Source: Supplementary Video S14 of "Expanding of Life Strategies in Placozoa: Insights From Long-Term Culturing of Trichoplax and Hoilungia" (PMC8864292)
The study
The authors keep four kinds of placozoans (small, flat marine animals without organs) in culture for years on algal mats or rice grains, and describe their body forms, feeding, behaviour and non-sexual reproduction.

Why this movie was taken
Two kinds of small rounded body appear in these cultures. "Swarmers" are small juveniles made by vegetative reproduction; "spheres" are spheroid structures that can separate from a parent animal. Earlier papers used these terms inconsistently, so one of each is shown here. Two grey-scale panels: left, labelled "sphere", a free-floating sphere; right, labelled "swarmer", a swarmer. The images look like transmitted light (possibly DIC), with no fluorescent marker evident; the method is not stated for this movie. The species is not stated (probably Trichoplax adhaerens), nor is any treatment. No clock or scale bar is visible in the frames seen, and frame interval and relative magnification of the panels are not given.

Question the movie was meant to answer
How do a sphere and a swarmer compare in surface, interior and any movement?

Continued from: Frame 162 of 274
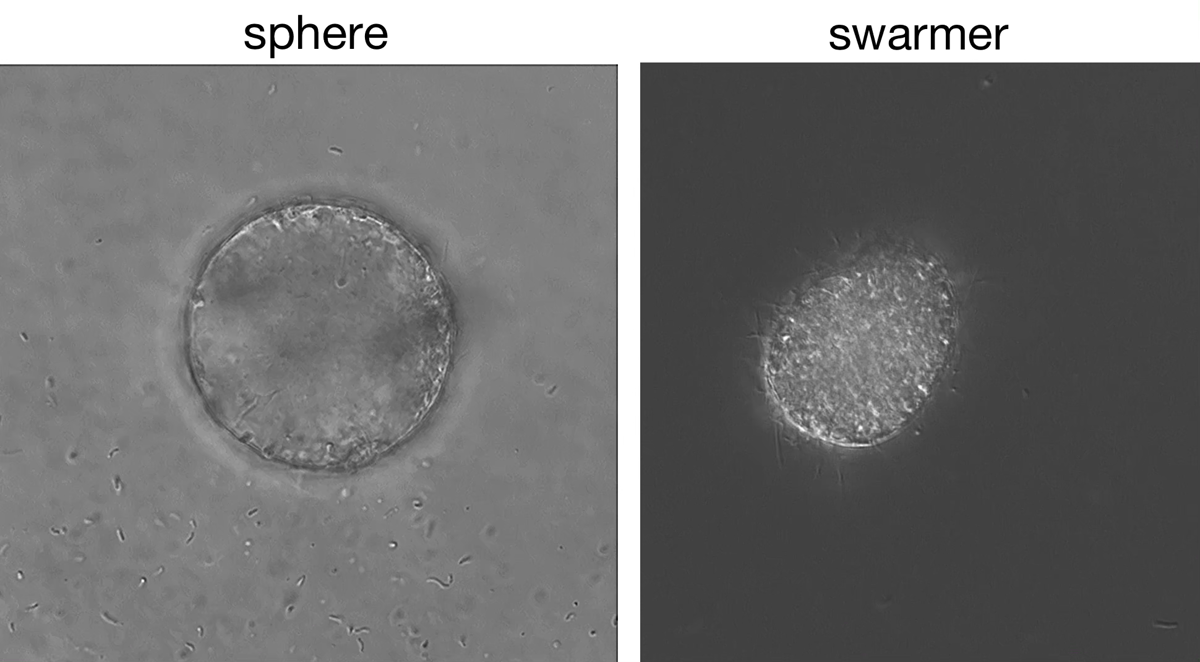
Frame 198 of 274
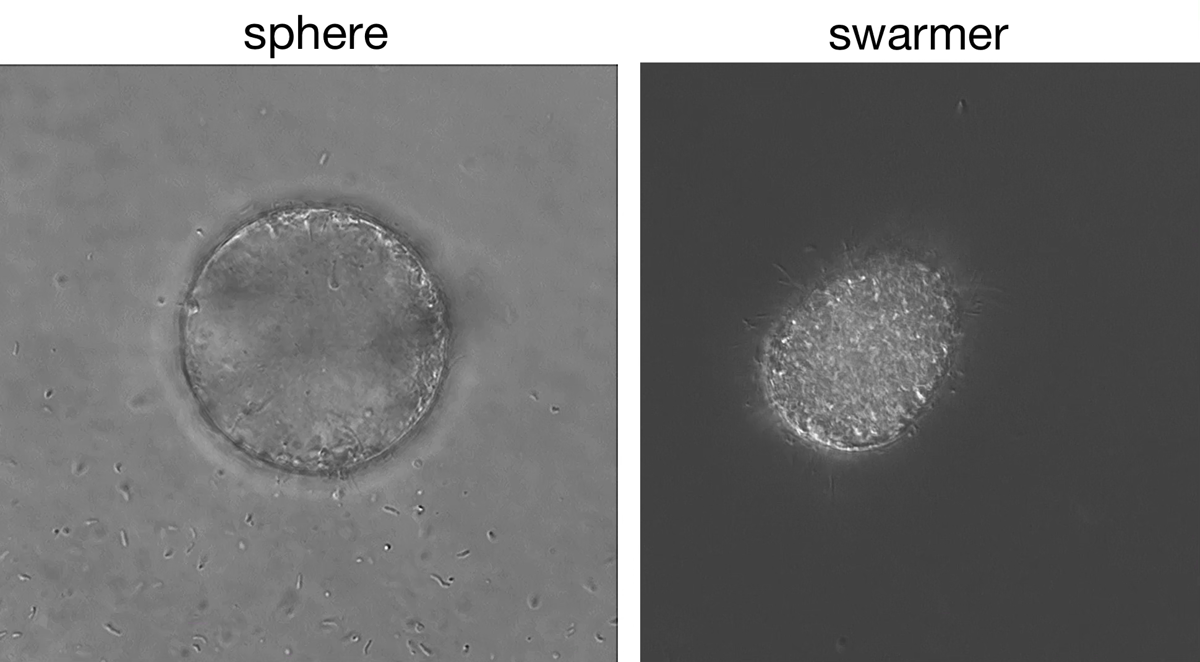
The swarmer probably keeps rocking, which exposes new patches of its ciliated surface. Long hairs now stand out in a V along the flank that had shown only short ones, while the cluster near the more rounded end thins. Cilia erecting or new ones entering focus could each explain this. Granules at the edge are replaced, yet the oval outline persists without a twitch. The body shifts slightly the same way as a nearby particle but much less far, so some drift is likely.

The sphere keeps drifting without clear rotation, its tethered inclusion moving in step, while a particle beyond the far rim travels further, again favouring passive transport. A bead just outside the opposite rim also moves with the wall, so it is probably attached, as a small cell or adherent bacterium. The two rod-like strands blur while curved threads near the lining briefly sharpen, consistent with tilting or focal change. They remain ambiguous between cell processes and bacteria.

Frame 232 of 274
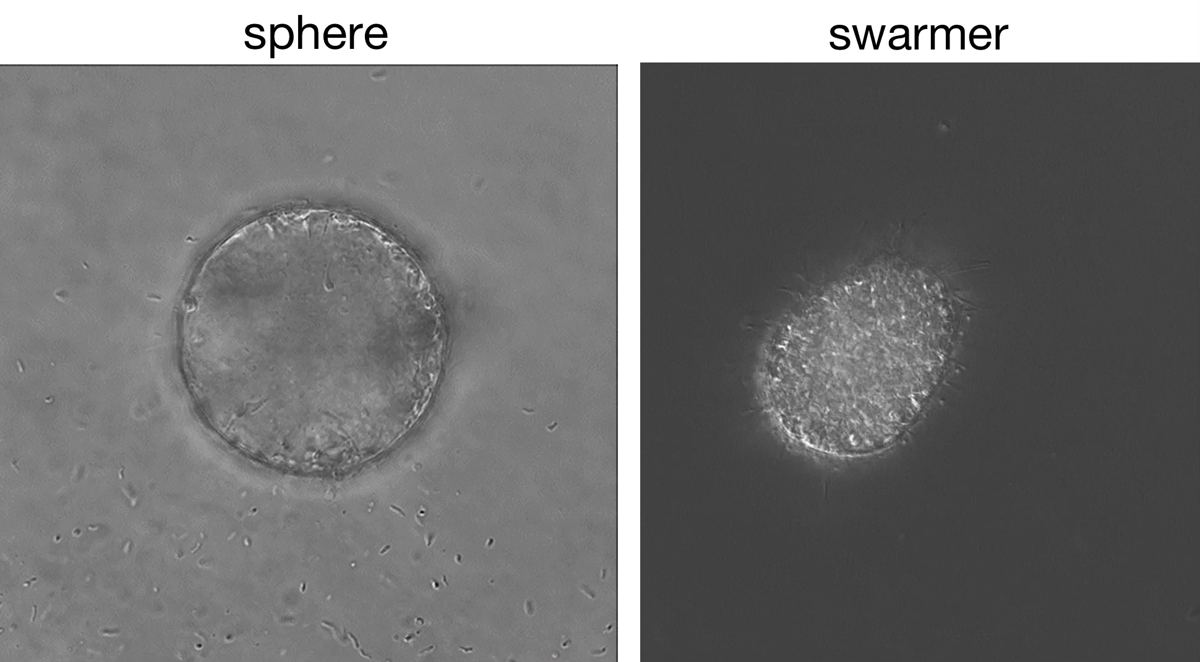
The swarmer's body is now nearly steady while its cilia keep rearranging, which makes ciliary activity easier to separate from rolling. Bright granules on both flanks stay recognisable, and a ring-like inclusion gradually sharpens near the rounded end and remains, so only slight tilting or a focal change is needed. The one exception is a small jolt near frame 219, when the body shifts a little and its granules change view briefly before much of the pattern returns. Meanwhile the V of hairs noted earlier breaks up, a bent hair appears briefly on the same flank, and long hairs fan out near the far end. Because these changes outpace the granules, cilia changing posture explain them better than rolling alone. One hair at the rounded end stays straight and in place, so the activity remains patchy. The body moves slightly the same way as a nearby particle but less far, consistent with partial drift.

The sphere creeps sideways with no more than about a degree of rotation. A faint line stands off the rim around frames 208 to 217, near where the long hair rose before; it may be that hair partly out of focus. The tethered inclusion again shows a rounded tip on a thread and broadly travels with the wall, strengthening the tether reading, while the rod-like strands near the lining sharpen again, probably through tilting or focus.

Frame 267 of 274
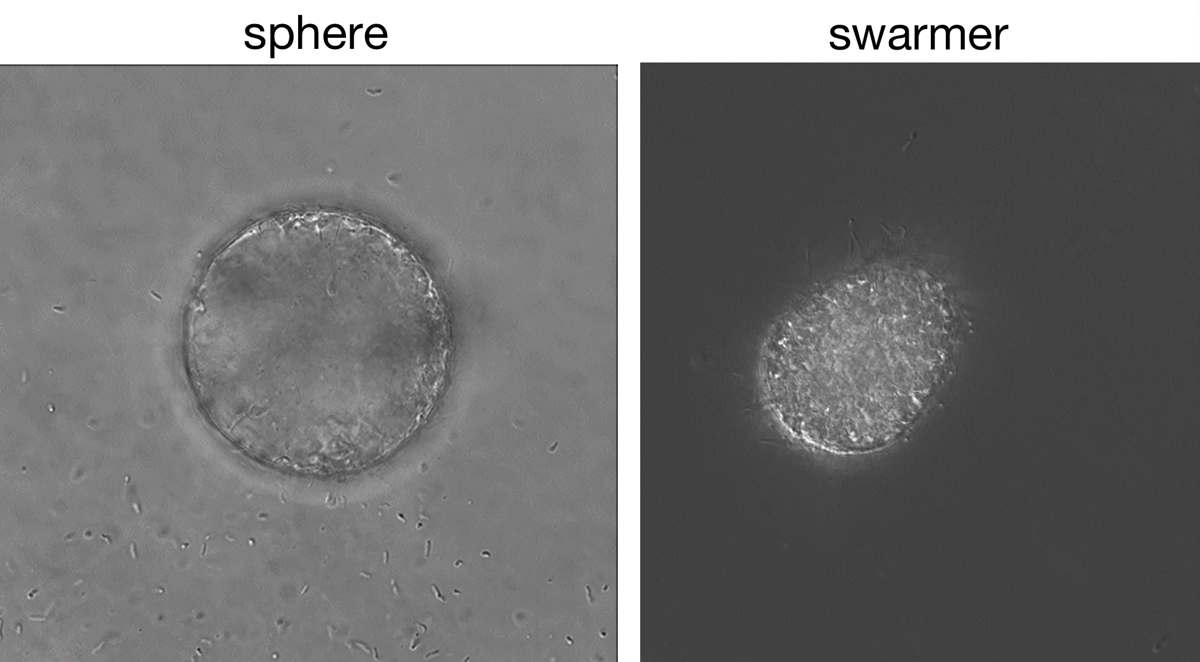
The swarmer rearranges its cilia while its body stays almost still. Several long hairs now stand up sharply along one flank and near the far end, one straight, one forked or crossing another, and one bent into a hook, while the sideways fan fades. Bright flank granules remain recognisable, so large rolling is unlikely. Slow ciliary bending probably contributes, though a small tilt or focus change could reveal these hairs, and individual strokes remain unresolved. The straight hair at the rounded end is no longer visible, so I cannot be sure it was permanently stiff.

The sphere keeps its taut, round outline but reverses its sideways creep and turns clockwise by 2 to 3 degrees, one of its larger turns in the movie. Its inclusion and thread follow the creep without fully sharing the turn, so the tether allows some swing or the inclusion lies at another depth. Bacteria on one side travel further along the general drift, while a rod beside the opposite wall barely moves; sheared water could therefore both carry and turn the body, without swimming. A small body near that wall shifts along the rim, more like a loose bacterium than a fixed cell.

Overall, the swarmer looks compact and granule-rich with more obvious surface activity, while the sphere appears thin-walled, sparse inside and mostly passive.

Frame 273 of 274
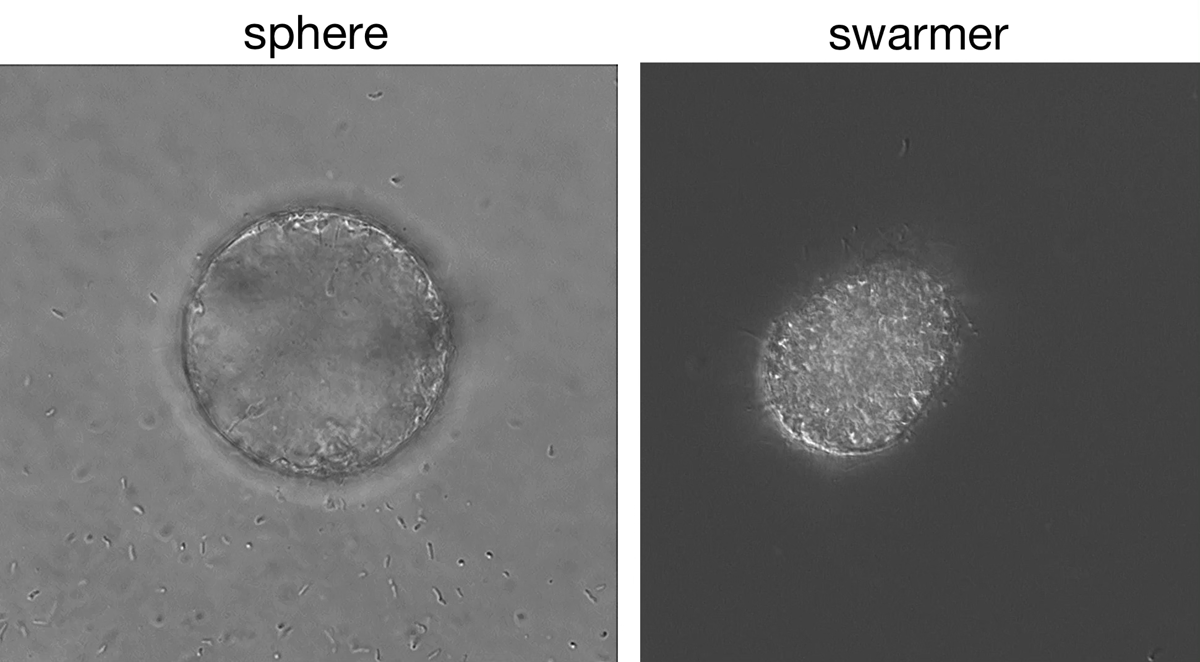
The swarmer keeps repositioning its cilia over an almost stationary body. The tall straight, forked and hooked hairs near its far end give way to shorter, less distinct ones, while a straight hair now projects from the adjoining flank. Flank granules and the oval outline hold, so large rolling or contraction cannot explain the change; cilia bending out of the focal plane can, as could a slight tilt. The movie still does not resolve individual strokes. A nearby rod turns and shifts slightly, which weak ciliary flow, drifting water or its own motion could produce.

The sphere pauses, with no clear creep or rotation, as it did around frames 40 to 70, even though some nearby bacteria move or reorient by small amounts. There is still no sign of sustained, directed swimming. The tethered inclusion stays in place, though its edge and thread soften slightly. The strands near the lining persist as a branched or looped structure, more like a cell process than separate bacteria, but their identity remains uncertain.

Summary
Placozoans move using epithelial cilia and contractile epithelial cells, without known muscles or synapses. The two rounded forms here arrange their cells differently. The sphere is a thin-walled, probably fluid-filled vesicle, with its cells concentrated in the rim. It stayed round throughout, drifted from the start, paused around frames 40 to 70, moved the opposite way to about frame 91, then drifted again with sideways reversals before pausing at the end. It also rocked back and forth in plane by 2 to 3 degrees. Free particles mostly moved the same way, so sheared water explains most of this better than swimming; between about frames 75 and 91 it outran them, and weak propulsion remains possible. One long rim hair stood raised at about frames 37 to 73, lay down, rose again by frame 123 and was flat by frame 141.

The swarmer is a compact oval packed with refractile granules. Its body held one pose until about frame 66, then turned and rolled, mostly between frames 66 and 105, its long axis swinging about 4 degrees one way and then some 14 degrees back before settling. Its view changed slowly to about frame 198 and little afterwards. Its marginal hairs, probably cilia, kept changing posture even while the body was still. Neither body showed sustained directed swimming or an abrupt contraction. Real elapsed time is unknown, so times are frame numbers only, and a new image appears only about every third frame.

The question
The movie answers partly. Surface: both bodies bear fine hairs, probably cilia, but the swarmer's stand out more and change more (frames 123, 198, 273); the sphere has a smooth, taut outline with fine hairs lying close to the rim and a few long ones standing off it (frames 55, 105, 123). Interior: the sphere has a sparse cavity with a few inclusions and strands (frames 1, 123, 273), whereas the swarmer is granule-rich, with granules around a finer-textured core (frame 75). Movement: the swarmer turns once over a limited stretch and otherwise stays nearly in place, creeping far less than the particles drifting past it; the sphere drifts and rocks slightly. Particles around the swarmer largely share one heading, so no ciliary current is evident. Single optical views mix surface with interior, strokes are unresolved, and unknown magnification prevents size comparison. One example of each cannot establish a general difference.

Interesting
First, an inclusion inside the sphere follows its drift and often shows a thread (frames 105, 123, 273), yet swings several degrees relative to the rim (frames 55, 141). It could be a fiber cell or cell process reaching across the cavity, a loosely hanging monociliated cell, or a body at another depth on a tilting wall. In flat animals, fiber cell processes are the internal link between the two epithelia (PMC8639732). I am moderately sure it is tethered, but unsure of its identity. Membrane and nuclear dyes with confocal stacks, then electron microscopy, could test this.

Second, the sphere's long hair rises and falls at least twice at one site (raised near frames 55 and 123, flat at 141) while a neighbouring straight hair barely moves. This could mean intermittent, uncoordinated ciliary activity. My confidence is low, because an attached filamentous bacterium bent by water would look similar. Tubulin and DNA labelling plus high-speed imaging in still water would separate them.

Third, the swarmer's hairs rearrange while its body hardly moves (frames 1 to 55 and 232 to 273), so ciliary activity may be too patchy to propel it, or contact may hold it; what set off the turn in between is not shown. I am moderately sure of the rearrangement, less so of its cause. High-speed imaging with tracer beads, on free and surface-touching swarmers, could test both.

